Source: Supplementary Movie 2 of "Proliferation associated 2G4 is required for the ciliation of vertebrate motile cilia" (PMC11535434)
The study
The authors use translation-blocking morpholinos (MOs) against Pa2G4 in Xenopus laevis embryos, injected into ventral blastomeres at the 4- or 8-cell stage, and test what Pa2G4 does in multiciliated cells of the larval epidermis and in other ciliated tissue.

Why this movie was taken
It is the Pa2G4 morphant (label 2G4MO) in a set of three high-speed recordings; the others are a control morphant and a rescue embryo (morpholino plus Pa2G4 mRNA). It shows the multicilia of a multiciliated cell at stage 32. Single panel, greyscale; no fluorescent marker is mentioned for these recordings and the image looks like transmitted light. Recorded on an upright microscope at 300 frames per second, 1500 frames over 5 s; the printed clock runs from 0.00 to 4.99 s. The file has only about 500 distinct frames, so many are repeats. Scale bar 5 µm.

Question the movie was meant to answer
How do the cilia of a multiciliated cell move, if at all, when Pa2G4 is knocked down?

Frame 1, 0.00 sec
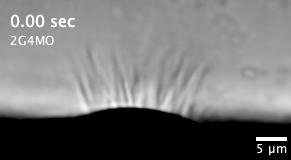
A single multiciliated cell is seen in profile here, its apical surface bulging about 20 µm across from the embryo's epidermis and carrying a tuft of cilia into the surrounding water. In normal Xenopus skin, such a cell carries a hundred or more motile cilia, each built on a basal body docked in apical actin. Axonemal dynein slides the microtubule doublets to bend each cilium, and basal bodies aligned by planar polarity and flow make the strokes share one direction, at roughly 20 beats per second, so that the cells drive fluid along the body. Here Pa2G4 translation is blocked, and the test is whether cilia form and whether they can still beat, two things that can fail separately.

In this cell cilia have clearly formed: many distinct shafts reach about 8–10 µm, so knockdown has not abolished basal body docking or axoneme growth here, although the number cannot be counted from the side. The shafts are fairly straight and fan outward, leaning away from the middle of the dome on both flanks, rather than curving together as in a shared stroke. That could reflect resting cilia standing perpendicular to a domed surface, or poorly aligned ones. One instant cannot tell immotile from beating; the following frames must.

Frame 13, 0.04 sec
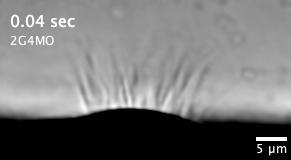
The cilia of this cell are not beating in anything like the normal way. Reported epidermal beats at this stage run near 22 per second (PMC8233316); the control morphant filmed for this set is slower on its own clock, repeating roughly every 0.24 s, but its tuft is already clearly rearranged after 40 ms. Here, the recognizable shafts on both flanks and near the crown of the dome keep the same base, lean and near-straight outline throughout, with only slight changes in contrast, mostly toward the tips. That favours the resting-cilia reading of the outward fan over a misaligned beat, because poorly oriented cilia would still bend.

The axonemes are therefore probably standing without productive dynein-driven sliding, whether because dynein arms are missing or because assembled arms are inactive; the movie cannot separate these. The small bodies in the water beside the tuft also stay nearly in place, consistent with no strong local flow, if they are free particles. A slow or intermittent beat is still possible, because 40 ms is only about a sixth of the control's cycle.

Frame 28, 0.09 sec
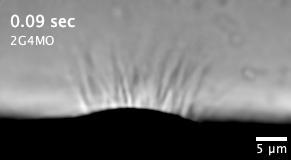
The cilia still show no beat, and the record now covers about 90 ms. That would be nearly two cycles at the frequency reported for normal skin, but only a little over a third of the cycle shown by this set's control morphant, whose tuft is nevertheless rearranged within such a time. Here the cilia hold their lean at the moments between as well, so two views have not simply caught a beat at the same phase. The pair of shafts at the crown and the main shafts on both flanks stay rooted and near-straight, with no power stroke or recovery bend.

Some cilia between the crown and one flank do change slightly: their upper parts look longer and gently curved by the end, and the outermost shafts on the other flank become harder to trace. These differences are little larger than frame-to-frame flicker. They could be weak residual dynein activity, passive sway, or overlapping cilia drifting through focus; the whole epidermis also trembles by a tenth of a micrometre or so. No coordinated bend travels across the tuft, and the nearby bodies barely shift, so any residual motion is probably not pumping fluid. A slow or intermittent beat remains untested.

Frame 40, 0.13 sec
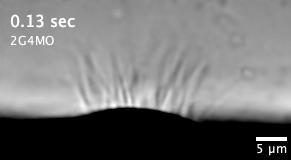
The cilia remain at rest, and the record now spans about 130 ms, roughly half the cycle seen in this set's control morphant. The shafts on both flanks and the pair at the crown keep their bases and outward lean, and none sweeps through a power stroke or folds into a recovery bend. Half a control cycle is too short to exclude a slow continuous beat in any one cilium, but in a beating tuft different cilia would be caught at different phases and some would be seen to bend. A tuft beating together more slowly is therefore unlikely; a few slow or intermittent cilia remain possible.

The upper parts of shafts near the crown and on the inner side of one flank sharpen and fade, but the changes do not build in one direction, which favours passive sway or small changes in focus here. The nearest suspended body shifts only slightly, so there is still no sign of strong flow. Cilia that stand without beating are what a motility defect separate from ciliary assembly would produce, though the cause is not visible here.

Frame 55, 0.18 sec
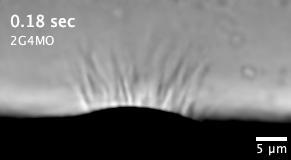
The cilia stay at rest for another 50 ms, so the record now covers about 180 ms, enough for a full cycle of any continuous beat faster than about 6 per second. The crown pair and the shafts on both flanks keep their bases and outward lean, and the shafts between them only blur and sharpen, without a bend travelling from base to tip.

The suspended body beside the tuft makes the flow argument stronger. It becomes brighter and rounder but moves only a fraction of a micrometre. Beating *Xenopus* epidermis typically drives water at a hundred micrometres per second or more, which would carry a free particle several micrometres in this time. If this body is free, the tuft is doing almost no pumping. The epidermal edge also rises very slightly, so small embryo or focus drift probably explains some of the shaft flicker. Rare twitches remain possible.

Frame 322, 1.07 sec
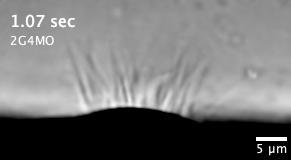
A few of this cell's axonemes are clearly motile, while most stay at rest. Between the crown and one flank, one cilium makes three strokes, starting at about 0.22, 0.54 and 0.92 s. In each it sweeps toward that flank nearly straight, then hooks near its base, and the bend climbs the shaft as an arch: in the third stroke the hook is about 3 µm above the surface at 1.03 s and the arch at 5–6 µm by 1.07 s. A straight sweep followed by a base-to-tip bend resembles a power and a recovery stroke, and on a shaft whose neighbours stay still it is hard to explain by drift or flow, so dynein-driven sliding probably survives there.

Two more cilia move with their own timing. The outermost one on the same flank rises from near the surface at about 0.40–0.45 s, stands in a curve, and drops outward again by 0.85 s. On the opposite flank an inner cilium swings 2–3 µm toward the crown between about 0.45 and 0.65 s, holds there, and returns by about 0.95 s. The crown pair keeps its lean, and the nearest suspended body has a net shift of only about 1 µm since 0.18 s. Motility is severely reduced and uncoordinated, but not absent.

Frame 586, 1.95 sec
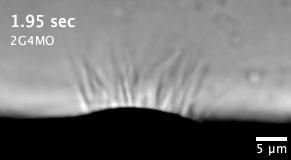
The active axonemes fire single strokes separated by pauses. The inner cilium between the crown and the active flank strokes again from about 1.32 s and from about 1.78 s. In the second of these a tight hook appears close to the surface at 1.88 s, opens into an arch by 1.91–1.93 s, and unrolls toward the tip by 1.95 s. That base-to-tip sequence resembles a recovery stroke and probably reflects dynein-driven sliding. Its strokes so far start 0.3–0.5 s apart, or 2–3 per second, although each lasts only about 0.2–0.25 s, close to the whole cycle of roughly 0.24 s in this set's control morphant. What is impaired is therefore probably starting the next stroke more than completing one.

The outermost cilium of the same flank works on its own schedule. It rises at about 1.10 s and drops by 1.30 s, rises again at about 1.43 s, holds, then sinks outward between about 1.77 and 1.87 s and is lost near the surface. The crown pair and opposite flank still hold their lean. The nearest suspended body has shifted by under 1 µm since 1.07 s, so this local activity evidently produces little net flow.

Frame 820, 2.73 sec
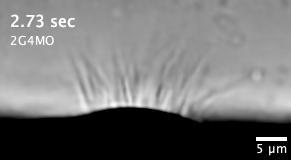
The inner axoneme completes a full beat but takes longer to begin it, while most of the tuft stays at rest. Between the crown and the active flank it stands idle from about 2.0 to 2.50 s, sweeps toward that flank nearly straight by 2.55 s, hooks close to the surface at 2.62 s, carries that bend upward as an arch by 2.66 s, unrolls by 2.69 s and is nearly straight again at 2.73 s. The stroke itself still lasts about 0.2–0.25 s, but it starts some 0.7 s after the previous one, so this is not a steady slow beat: the wait between strokes is variable and the stroke is not.

The outermost cilium on that flank is busier, with different timing. It rises at about 2.10 s and drops by 2.35 s, rises again at about 2.48 s, sweeps down and outward from 2.57 s, and re-emerges low and arched at 2.70–2.73 s. The crown pair and opposite flank keep their lean, and the nearest suspended body has shifted only about 0.5 µm or less since 1.95 s. Working dynein, or the control that triggers it, is probably distributed unevenly among these cilia, leaving too few active to pump fluid.

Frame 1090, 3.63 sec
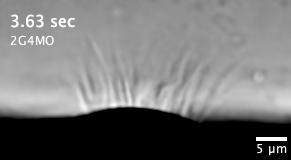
The motile cilia spend most of this interval paused, yet others stir. The inner shaft between the crown and the active flank rests for about 0.8 s after its last recovery. From about 3.53 s it sweeps toward that flank nearly straight, and by 3.63 s it is hooked 3–4 µm above the surface. That is the same order as its earlier strokes, straight sweep first and hook second, so the stroke remains orderly and only its timing is irregular.

The outermost cilium on that flank, low and arched at 2.73 s, rises into a gentle curve and holds it, with only small dips near 3.45 and 3.63 s. A resting neighbour on the same flank shifts outward at about 3.1–3.2 s and does not return. On the opposite flank an inner cilium swings 2–3 µm toward the crown between about 2.95 and 3.2 s, its lower half leading and its tip following, and then holds there, traceable to about 11 µm. A bend led from below, on a cilium whose neighbours stay put, is probably active sliding rather than focus. Dynein may generate strokes in several axonemes without sustaining the regular switching of a normal beat. The suspended body has moved only a fraction of a micrometre, so pumping still looks negligible.

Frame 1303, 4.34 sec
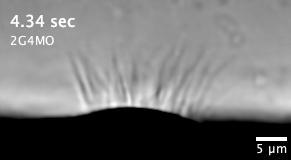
One axoneme in this cell can still switch dynein-driven sliding in an orderly way. The shaft between the crown and the active flank finishes its recovery by about 3.73 s, rests, and starts a new beat at about 4.10 s. It leans toward that flank, nearly straight, at 4.14–4.18 s, hooks about 3–4 µm above the surface by 4.21 s, carries the bend upward as an arch through 4.25 s, unrolls by 4.29 s and is straight and more upright at 4.34 s. The beat again takes roughly 0.2–0.25 s, about 0.6 s after the previous start.

The outermost cilium on that flank holds its gentle curve after a small dip at 3.63 s. On the opposite flank the inner cilium that had been held toward the crown returns to its outward lean between about 3.68 and 3.8 s. At the crown, one shaft shifts by 1–1.5 µm away from the active flank at 4.20–4.30 s and stays there, so the crown is not wholly immobile. Such contrast between neighbours on one cell suggests the defect lies axoneme by axoneme, perhaps in dynein supply or activation, rather than in a cell-wide lack of ATP. The suspended body has shifted only about 0.5 µm since 3.63 s, consistent with negligible pumping.

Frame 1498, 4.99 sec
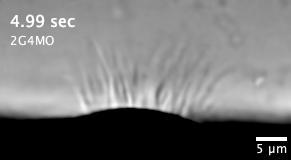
Several of this cell's motile cilia move again, each after its own pause. The inner shaft between the crown and the active flank beats once more from about 4.55 to 4.77 s and then rests to the end. The outermost cilium on that flank, held in a curve for almost 2 s, drops outward at about 4.68–4.75 s and is barely traceable at 4.81 s. It re-emerges at 4.95 s as a low outward arch and rises into a higher curve by 4.99 s. On the opposite flank the long inner cilium swings toward the crown again, between about 4.65 and 4.85 s, and holds there. This supports bouts of dynein-driven bending separated by pauses.

The outer shafts of the opposite flank and most crown cilia show no stroke. The suspended body shifts under 0.5 µm even as the rising cilium's tip passes close by in projection, so it may be tethered or at another depth; other bodies farther out in the water have also kept their places.

Overall, this morphant cell builds cilia but lacks coordinated beating, with a few axonemes still active. Faulty dynein supply or activation is plausible but not tested here.

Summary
A multiciliated cell moves fluid when axonemal dynein bends each of its many cilia about 20 times per second (about 22 in normal *Xenopus* at stage 32, PMC8233316) and polarity aligns the strokes. In this Pa2G4 morphant cell, cilia have formed, with traceable shafts of about 8–11 µm, but most stand idle. From 0.00 to 0.18 s no cilium makes a stroke. Between the crown and one flank, one shaft then makes nine strokes in 5 s, starting at about 0.22, 0.54, 0.92, 1.32, 1.78, 2.50, 3.53, 4.10 and 4.55 s. Each lasts about 0.2–0.25 s: a near-straight sweep, then a bend running from base to tip. The waits between starts vary from 0.3 to 1.0 s. The outermost cilium on that flank rises and drops repeatedly until 2.7 s, holds for almost 2 s, then drops at 4.7 s and rises again by 4.99 s. On the opposite flank an inner cilium swings toward the crown at 0.45–0.65, 2.95–3.2 and 4.65–4.85 s, with pauses between. A crown shaft shifts once, at 4.20–4.30 s. The kymograph crosses the crown's surface, where the irregular edge jitter is shared by the whole epidermis and is therefore embryo movement, not beating. Dynein probably still works in a few axonemes, intermittently.

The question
Most cilia of this knockdown cell do not visibly beat; a few make single strokes, intermittently and without coordination. The movie answers this clearly for the traceable cilia of this cell. In the companion movies, the control and rescue tufts move throughout, repeating roughly every 0.24 and 0.17 s on the same clock. Those rates are below the reported 22 per second, so conditions or the clock may slow them, but the comparison between movies stands if their clocks agree. Particles stream past the rescue cell at roughly 100 µm per second on that clock, while bodies near this morphant cell drift only about 2 µm in 5 s, so net pumping looks negligible, although they may be tethered. The rescue supports a Pa2G4-specific effect, but each movie shows one cell in profile and overlapping cilia may hide motion. The molecular cause is not visible.

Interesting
1. Neighbouring cilia differ in motility within one cell. Uneven morpholino inheritance between cells cannot easily explain this, so dynein arms may be distributed unevenly among axonemes. I am fairly sure of the contrast, unsure of the cause. Staining outer and inner arm dyneins cilium by cilium, or electron tomography, after filming the same cell would test it.

2. The active shaft's stroke takes about as long as a whole control cycle on the same clock, but the next stroke is delayed by a variable pause. Bend propagation may be nearly intact while starting or repeating the beat fails. I am fairly sure of the timing, unsure of the mechanism. Adding ATP to demembranated cilia would separate faulty axonemes from limited fuel or signalling.

3. Idle cilia fan outward over the dome, but the two active cilia on one flank make their straight sweep in the same direction. This favours a simple resting posture over gross misalignment, at least there; the stroke direction of the opposite-flank cilium is unclear. Flow refines basal body polarity in *Xenopus* skin, so its loss could still matter. Imaging rootlet and basal foot markers from above, with and without imposed flow, would test it.

